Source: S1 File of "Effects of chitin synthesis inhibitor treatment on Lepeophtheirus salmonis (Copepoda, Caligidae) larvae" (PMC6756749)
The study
The authors expose newly hatched larvae (nauplius I) of the salmon louse, a parasitic copepod, to one of four chitin synthesis inhibitors (diflubenzuron, hexaflumuron, lufenuron or teflubenzuron). They then follow the larvae's appearance, behaviour and molting, and measure transcripts of chitin-related genes.

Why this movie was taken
It is part of the description of treated larvae. It shows live nauplii (nauplius II in the text) three days after teflubenzuron treatment. In the phenotype experiments, larvae were exposed for about 2 to 2.5 h at 10°C in seawater with 0.1% DMSO (teflubenzuron dose 26.2 nM, 0.01 mg/l; presumably the dose used here), then rinsed and kept in flow-through incubators at about 9°C. Single panel, microscope view without a fluorescent marker; colours are not a reporter. Two larvae are in view in the first and last frames; by the caption both are treated, and no control is labelled. No clock or scale bar is visible in these frames; the frame interval is not stated. About half the frames are duplicates.

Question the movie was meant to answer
What do teflubenzuron-treated nauplii look like, and how do they behave, three days after treatment?

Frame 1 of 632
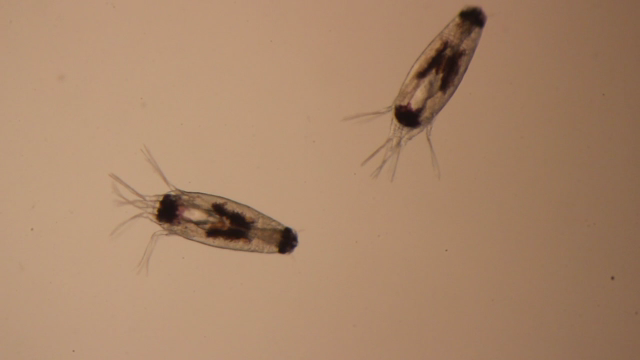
These are non-feeding nauplii of the salmon louse, which live on maternal yolk and normally swim in bursts by beating three pairs of limbs: antennules, antennae and mandibles. Muscles pull against a chitin-reinforced cuticle, so the same layer provides shape, protection and leverage. At each molt the epidermis must build a new cuticle beneath the old one before shedding it. Benzoylureas such as teflubenzuron block chitin production; work in insects and mites points to chitin synthase 1 as the target. A brief exposure at nauplius I could therefore leave a defective cuticle after the next molt, and the movie asks how such larvae look and move three days later.

Both larvae still hold a continuous, spindle-shaped body outline, with no obvious rupture. Dark pigment marks both ends and paired mid-body patches, while the paler interior probably includes remaining yolk and developing gut. The limbs cluster at the head end and project forward or sideways as thin, weakly defined shafts with setae. That could reflect poorly stiffened limb cuticle, but the stroke position or viewing angle could also explain it. Without a control, the defect cannot be judged from this frame, nor can a still show whether the limbs are beating.

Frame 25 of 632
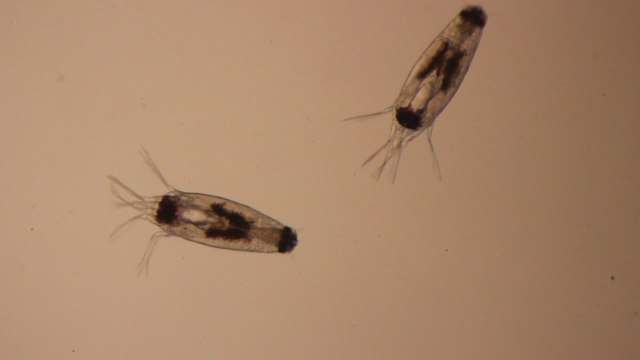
Neither larva makes a visible swimming stroke over this interval, but the one farther from the field's center slowly turns. From about halfway, its head end swings sideways by nearly 2% of its body length while the tail end moves far less, a turn of just under one degree. The limbs are carried with the head and keep their spread, so they are not driving it by beating. The other larva shifts by less than 1%.

The limbs, pigment and pale compartment of the turning larva sharpen together, while its neighbour's sharpness does not change. That suggests a slight tilt or roll of the animal itself, probably passive settling in the water. It would also explain why the pale compartment behind the head pigment looks different by the end: it does not grow, and no part of it moves separately from the body wall. There is therefore no sign yet of gut or trunk contraction.

A pause between swimming bursts and impaired swimming both fit this stretch. The crisper limb shafts also mean that some of this animal's earlier weak limb definition came from its tilt rather than from poorly stiffened cuticle.

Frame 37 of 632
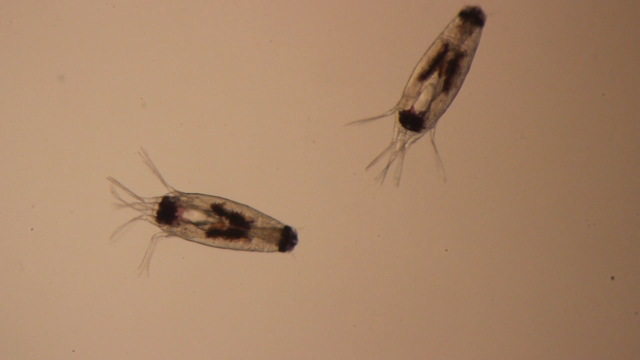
The larva farther from the field's center probably flicks its swimming limbs and turns without making headway. It first keeps swinging slowly, as before. Then its limb shafts and tips fade faintly for a single view, and by the next the head end has stepped sideways by about 2% of body length while the tail end moves about 1% the other way. The whole animal rotates by nearly two degrees about a point in its hind trunk, and the limbs are crisp again in almost their former spread.

Faded limbs followed at once by a body turn fit a brief, uneven stroke that pushes harder on one side. In other copepod nauplii, turns are made by backward strokes of the limbs on one side while the opposite limbs counter-move [PMC3480368]. The other larva stays still, which argues against stage movement, although a local water movement remains possible because the fading is slight.

The body wall turns as one piece without a kink, so it keeps enough stiffness for this small load. If this was a flick, the limb muscles still work, but it produced almost no thrust. Whether that reflects a partial stroke or teflubenzuron-softened limb cuticle cannot be told.

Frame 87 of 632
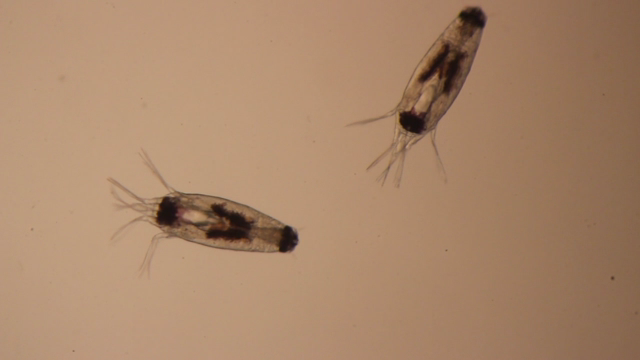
Both larvae are quiescent for most of this interval: neither makes a swimming stroke, and their limbs stay spread at nearly the same angles. The pale compartment of the larva farther from the field's center shows no contraction.

That larva keeps the angle it reached in its last step. A lack of recoil does not count against muscle action, because at this size water's viscosity dominates; other copepod nauplii do not coast when their limbs stop [PMC3480368]. The held position therefore fits a brief limb flick as well as a passive push.

Near the end, both animals begin to slide slightly in the same direction, by well under 1% of body length, with no bend and no change in limb angles. Two separate larvae moving together points to slow water movement rather than to muscle in either one. Slow drift of this kind looks different from the abrupt single-view step seen before.

The pause does not separate a normal rest between bursts from weak muscle drive or limb cuticle too soft to use. Both body walls hold their outlines at rest.

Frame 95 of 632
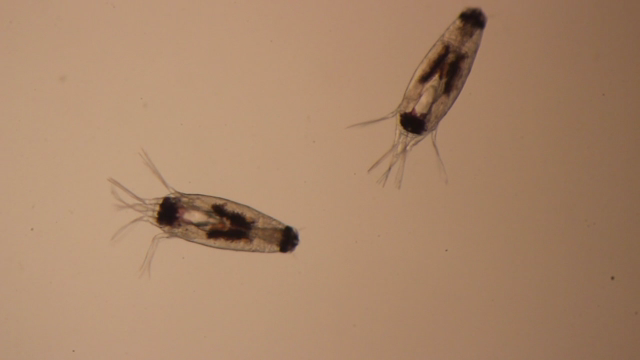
The larva farther from the field's center makes an abrupt small step forward. Both animals are first sliding slowly together, which fits the water drift already under way. Then, within one view, this larva's head, trunk and tail all advance by about half a percent of body length, with a slight sideways shift, and hold there. Its neighbour makes no such jump.

The sudden onset and head-first direction suggest a weak limb stroke, completed between two views so that the limbs are already crisp again and back in their spread. A local water movement could also do it, since no limb is caught moving here. Either way, the gain is tiny: other copepod nauplii travel one to several body lengths in a swimming jump [PMC3480368].

No contraction shows in either pale compartment. A fine crease in the body wall beside this larva's compartment looks sharper, but focus could explain that, so it should not be read as buckling cuticle. Whether the animals are resting or have been left unable to swim by teflubenzuron stays open.

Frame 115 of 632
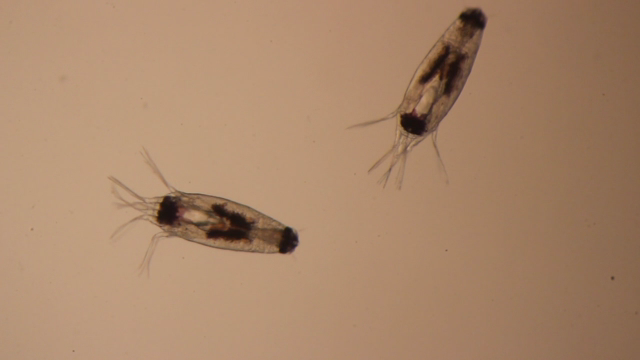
Neither larva swims in this interval. In both, the swimming limbs hold the same spread and no limb blurs or strokes. The larva farther from the field's center settles slowly after its forward step, its head end easing sideways by less than 1% of body length, without any further jump.

The larva nearer the field's center turns even less, by under half a degree, head and tail shifting in opposite directions. Its pale compartment looks slightly different by the end, but the internal pigment and tissue move with the body wall rather than within it. Slight tilting explains this without a gut or trunk contraction.

Slow, smooth turning of both bodies with fixed limbs is probably passive drift. Muscle activity is thus not detectable here in either animal, which says nothing about whether teflubenzuron has weakened the limb cuticle or whether these larvae are simply resting.

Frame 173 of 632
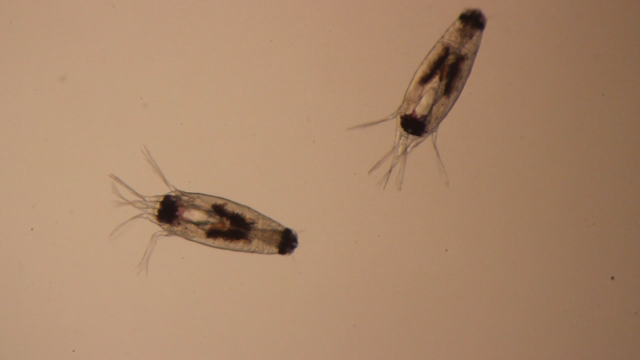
The larva farther from the field's center flicks its swimming limbs. After a still stretch, limb shafts on one side sweep out into a faint fan for a single view, while the neighbour's limbs and the background stay sharp. In the next view the limbs are crisp again in nearly their former spread. Fast muscle-driven motion explains this; slow drift cannot.

The flick moves the animal very little. The body jumps forward by about 0.6% of its length, slips partly back, then settles with a slight sideways swing. In other copepod nauplii the body also moves backward during the recovery stroke, because at this size there is no coasting [PMC3480368]. A stroke that gains so little probably involved only some limbs or a small part of the normal arc.

This makes a limb flick more likely for the earlier abrupt steps of this animal. It argues against complete limb paralysis, but weak drive, a partial stroke and teflubenzuron-softened limbs that bend instead of pushing would look alike. The larva nearer the center turns slowly by about half a degree with no limb movement.

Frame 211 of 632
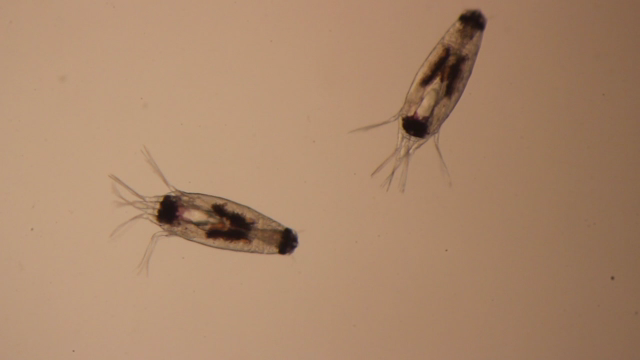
The larva farther from the field's center flicks its limbs again. It lies still for most of the interval; then several limb shafts on both sides blur and fade for a single view, while its trunk and the neighbour stay sharp. The limbs are crisp again in the next view, back in nearly their former spread.

As the stroke ends, the animal turns by about one degree: its head end steps sideways by over 1% of body length and eases on a little further, while the tail end barely shifts. Forward gain is under half a percent. Unequal strokes on the two sides would turn the body like this, and the trunk shows no bend, so limb muscle rather than trunk muscle is the likely driver.

The pale compartment travels with the head and changes little, giving no sign of gut contraction. The body wall holds its outline through the flick. The limb muscles are clearly able to contract, but the stroke still yields almost no swimming; softened limb cuticle, a partial stroke or contact with the substrate could each be responsible. The neighbour makes no flick.

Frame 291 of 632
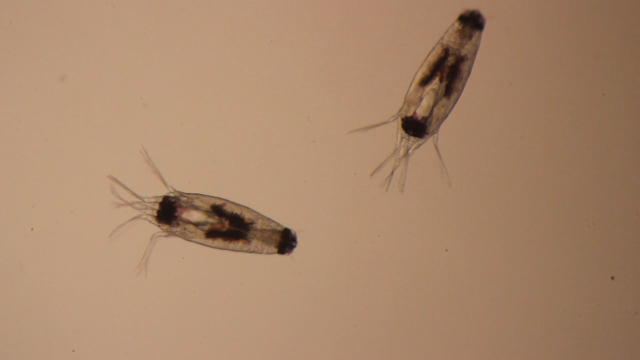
Neither larva is caught making a limb stroke in this longer stretch, but both shift slightly, in two different ways. The larva farther from the field's center makes one abrupt small step before the middle of the interval: head, trunk and tail move together by about half a percent of body length and then hold. Its limbs are back in their spread, with only a faint softening at the tips. Coming after two visible flicks, this step is probably another weak stroke that fell between views.

The larva nearer the center instead slides gradually head-first, mostly in the later part, by under 1% of its length, with limbs fixed and no bend. That smooth motion is more likely passive drift. The two net shifts point the same way, but they happen at different times, so one shared water movement does not explain both.

The pale compartments and paired pigment masses keep their shapes, giving no sign of gut or trunk rhythm. Both body walls hold their outlines. Whether teflubenzuron has softened the limbs remains untested.

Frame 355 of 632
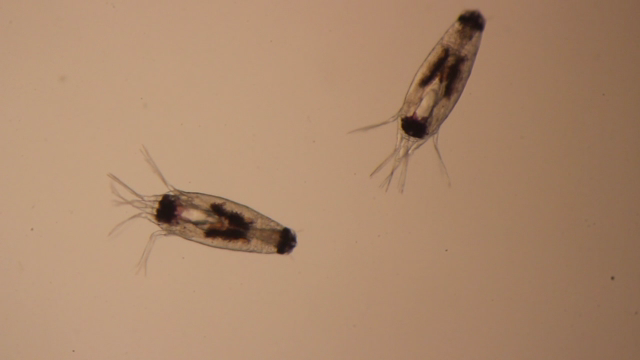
The larva farther from the field's center makes another weak limb flick, and this time it turns the other way. Its outer limb shafts fade slightly for one view, and in the next the head end has stepped sideways by about 1% of body length, opposite in direction to its earlier turns. The tail hardly moves. The head then eases part of the way back, so by the end the animal lies almost at its starting angle and only the sequence reveals the movement.

A turn in the reverse direction suggests that the stronger push can come from either side, so the limb muscles of both sides probably still work. The thrust remains too small to carry the animal forward. Local water movement is less likely, because the neighbour shows no matching jump.

The larva nearer the center only slides slowly head-first by about half a percent of its length, with its limbs fixed. Neither pale compartment changes beyond the overall flicker in brightness. Low activity, broken by brief ineffective flicks in one animal, is the main behaviour so far; without a control or a provoked swim it cannot be assigned to teflubenzuron-weakened cuticle.

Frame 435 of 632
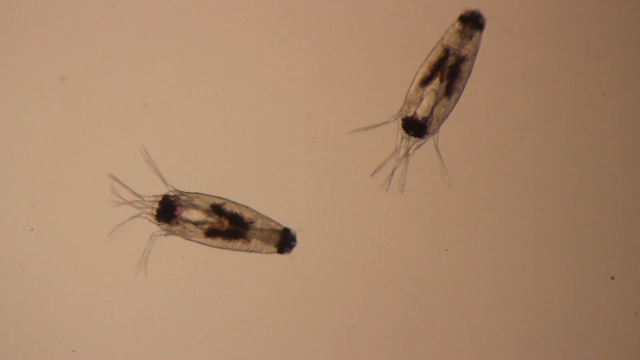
Neither larva is caught making a swimming stroke over this interval, and their limbs keep the same spread. The larva farther from the field's center makes only one tiny abrupt step, near the middle: its whole body shifts by less than half a percent of its length, slightly backward and sideways, then holds. It resembles the small jumps that accompanied its visible limb flicks, so a very weak stroke is possible, but no moving limb is captured.

Its pale compartment keeps the same brightness and outline at both ends, so the gut and nearby muscle show no net displacement. The neighbour's compartment also shows no change beyond flicker in the image, and its body moves only by slow drift.

Between steps both animals lie still with limbs spread, so they are probably resting on or near the substrate rather than holding position by limb beating. Their intact outlines show only that the body wall keeps its shape at rest. Low activity after teflubenzuron remains the main observation, with its cause unresolved.

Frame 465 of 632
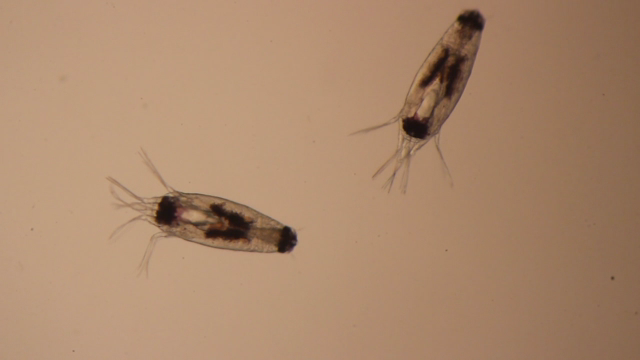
The larva farther from the field's center turns abruptly by about one degree, still without swimming. Early in the interval its head end steps sideways by over 1% of body length between two views, while the tail end moves a smaller distance the opposite way. The body rotates about its hind trunk as one piece, then shifts slightly sideways and holds.

The limbs are crisp and nearly back in their spread by the time the turn is seen, so no stroke is caught. The movement closely matches the earlier turns that came with limb blur, however, so it is probably another brief, one-sided flick falling between views. A small local water movement is less likely, since the neighbour makes no jump, and nothing suggests that the trunk itself bends.

The pale compartment travels with the body and keeps its shape, so there is no sign of gut contraction. The neighbour turns only slowly, by about half a degree, with its limbs still. Isolated turns without headway show some motor activity in one animal, but not whether teflubenzuron has made its limbs too soft to push water.

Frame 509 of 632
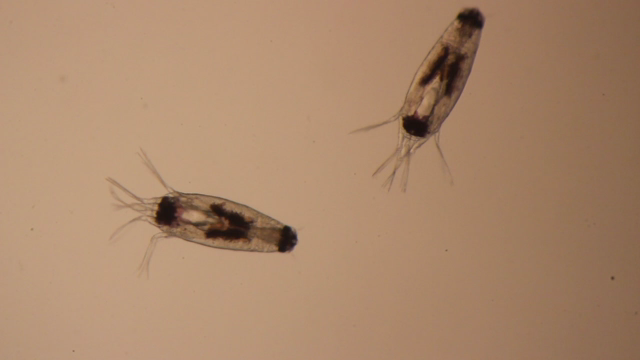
The larva farther from the field's center makes a strong limb flick that carries it backward. It lies still for most of the interval; then, near the end, limbs on both sides sweep through wide arcs and blur into faint fans for a single view, one side reaching far out from the head. The central limb shafts stay fairly sharp, so not all limbs join equally. By the next view the limbs are crisp and almost back in their spread.

Head, trunk and tail meanwhile move tailward together by a little over 1% of body length. A swimming stroke should drive a nauplius head-first, and only the recovery stroke pushes it back [PMC3480368]. A net backward step means that recovery outweighed power in this flick. That could happen if limbs or setae fail to stay spread and stiff during the power stroke, as softened cuticle might allow, or if only part of the stroke cycle was made.

The neighbour stays put, so this is neither stage motion nor a general current. Neither pale compartment contracts, and both body walls keep their outlines. The limb muscles can evidently move these limbs widely, yet not produce useful thrust here.

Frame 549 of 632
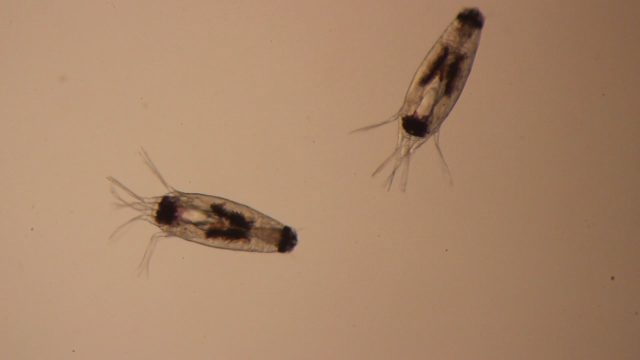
The larva nearer the field's center makes its first clear internal contraction. Past the middle of the interval, its paired mid-body pigment and the tissue between the two masses shift and fill out toward the tail within a single view, the dark masses covering about 7% more area. The limbs, head pigment, tail pigment and body wall stay in place. The displaced tissue then eases back, fast at first and more slowly later, and is about three quarters recovered by the end.

Abrupt onset with slow relaxation fits a muscle twitch, probably in the gut wall or in muscles attached to it, since the pigment lies alongside the gut. It is too sudden for pigment moving within cells, and a roll would shift the body wall and limbs as well. Adult salmon lice normally show gut peristalsis [PMC7828418], but no wave travels along the body here.

This animal is therefore alive and able to contract internal muscle, although its swimming limbs remain motionless. The larva farther from the center makes no flick, and its pale compartment and border tissue do not change. Working internal muscle beside idle limbs leaves rest and an effect of teflubenzuron on the limbs both open.

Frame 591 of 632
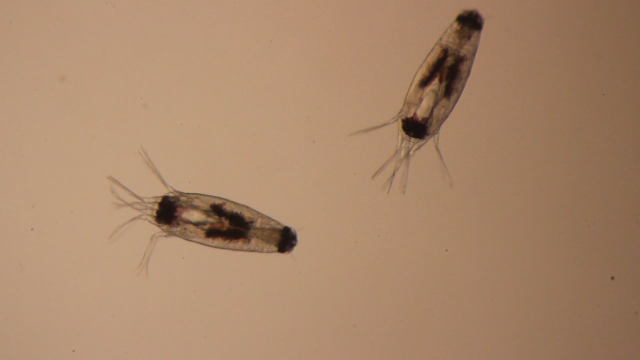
The larva farther from the field's center flicks its limbs again, and this time it moves forward. Early in the interval, limb shafts on both sides blur and fade for one view while its body and the neighbour stay sharp; the limbs then return to their spread. Head, trunk and tail advance together by a little over 1% of body length, roughly undoing the earlier backward step, after which the animal settles and holds.

Forward is the direction in which a power stroke should push, so this flick did yield some thrust. It is still tiny beside the swimming jumps of other copepod nauplii, which cover one to several body lengths [PMC3480368]. A similar flick drove the animal backward before, so the balance of power and recovery seems unreliable from one flick to the next.

This larva's pale compartment keeps its shape, and its gut shows no contraction. In the neighbour, the mid-body pigment finishes relaxing from its twitch and regains its earlier position, with no second contraction. Sustained swimming remains absent in both, and its link to teflubenzuron remains unresolved.

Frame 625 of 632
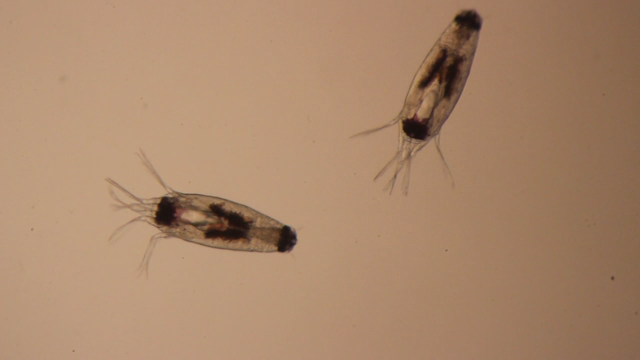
The larva farther from the field's center makes its most widespread limb flick so far. After a still stretch, almost all its limb shafts and setae blur and fade for a single view late in the interval, while its trunk and the neighbour's limbs stay sharp. By the next view the limbs are crisp again in nearly their former spread. Such brief, full recovery fits fast muscle-driven beating, not slow drift or a focus change.

The body gains only about half a percent of its length. Head and tail shift in opposite directions by over 1% each, so the animal turns by more than a degree about its middle instead of swimming forward. Unequal strokes on the two sides would do this.

The flick repeats a pattern now seen several times in this animal: a long pause, one brief limb movement, then a small turn or step in a variable direction. Complete limb paralysis is ruled out for this larva. Weak or partial strokes, contact with the substrate and teflubenzuron-softened limb cuticle could all account for the poor thrust, and the movie cannot separate them. The neighbour's limbs remain quiescent.

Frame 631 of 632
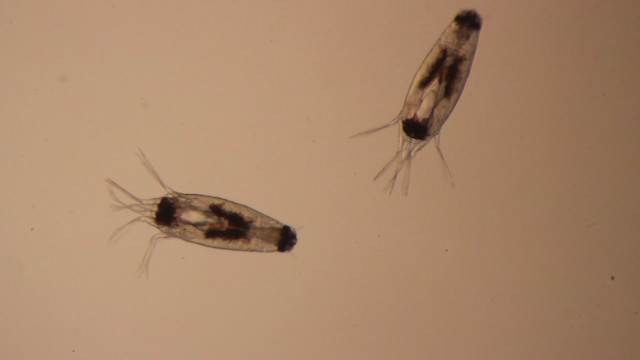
Both larvae are quiescent again as the movie ends. The last limb flick of the larva farther from the field's center is not repeated in this short stretch: its limbs stay sharp and spread, and its body keeps its new angle. Such pauses have followed each of its flicks, so this is the usual gap rather than a new state. Neither pale compartment contracts.

Across the movie, these teflubenzuron-treated nauplii keep intact body outlines and extended limbs but do not swim. One animal flicks its limbs repeatedly at scattered intervals and ends up turned by about seven degrees, having advanced only about 4% of its body length. The other never visibly moves its limbs but twitches once internally. Both are therefore alive with working muscle, and the first retains limb drive without useful thrust. A cuticle too soft to transmit muscle force would fit, but so would partial strokes, contact with the substrate or general weakness. Separating them would need untreated larvae filmed the same way, or a stimulus that provokes swimming.

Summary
Salmon louse nauplii live on yolk and swim by beating three limb pairs whose muscles pull on a chitin-reinforced cuticle. Each molt needs new chitin, which benzoylureas such as teflubenzuron block. No clock is shown, so times are frame numbers.

Both treated larvae keep intact body outlines and spread limbs, and neither swims. The animal farther from the field's center flicks its limbs repeatedly. The limbs blur for a single view at frames 151, 199, 503, 553 and 619, and fade faintly at 35 and 325. Abrupt body steps at 93, 245, 389 and 445 are probably flicks that fell between views. The events come roughly 45 to 80 frames apart. Each turns the body by two degrees or less, or moves it about 1% of its length or less: backward at 503, forward at 553. Between flicks the bodies only drift or settle slowly. The neighbour's limbs never visibly move, but between frames 531 and 533 its mid-body pigment and nearby tissue shift abruptly, then relax by about frame 591, probably a gut muscle twitch.

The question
Largely answered for these two animals. After three days they look whole: spindle-shaped, pigmented at both ends and mid-body, with limbs and setae extended and no rupture visible at this resolution. They do not swim. One makes brief limb flicks that turn or jerk it with almost no net progress, about 4% of its length forward and seven degrees of turn over the whole movie. The other lies with still limbs but can contract internal muscle. Neither animal is dead, and the first is not paralysed.

The movie does not show that teflubenzuron causes this. It has no untreated larvae, stimulus or time scale. Untreated newly hatched salmon louse nauplii swam actively in seawater in another study [PMC10348970], but that was an earlier stage in a different set-up. Weak muscle drive, partial strokes, contact with the substrate and softened limb cuticle all remain possible. Normal molting is also untested.

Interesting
1. The limbs sweep widely at frames 503 and 619 yet give almost no headway, and the flick at 503 drives the animal backward. In other copepod nauplii, thrust depends on limbs and setae staying straight and spread in the power stroke and folding in the recovery stroke, and one jump covers one to several body lengths [PMC3480368]. Soft limb cuticle might lose that asymmetry, though partial strokes or substrate contact would look similar. Confidence: high for the flicks and poor thrust, low for the cause. High-speed filming of touched treated and control larvae could measure limb bending and thrust.

2. The neighbour's mid-body twitch, with sudden onset near frame 533 and slow relaxation, occurs while its limbs and body wall stay still. Internal muscle therefore works while swimming limbs are idle. Adult salmon lice with chitin synthase 2 knocked down lose gut peristalsis [PMC7828418], so gut movement after teflubenzuron is worth counting. Confidence: high for the contraction, moderate for the gut as its source. Longer recordings of treated and control larvae, with gut muscle stained, would test this.

3. The trunk keeps its outline throughout despite chitin inhibition. Enough older or residual chitin may remain: after chitin synthase 1 knockdown in louse larvae, only the second molt was affected [PMC7828418], so the trunk may fail later. Alternatively, the lightly loaded wall may hold shape without much chitin. Confidence: high for the outline, low for the cause. Chitin staining, electron microscopy and indentation of trunk and limbs, against controls, could distinguish these.

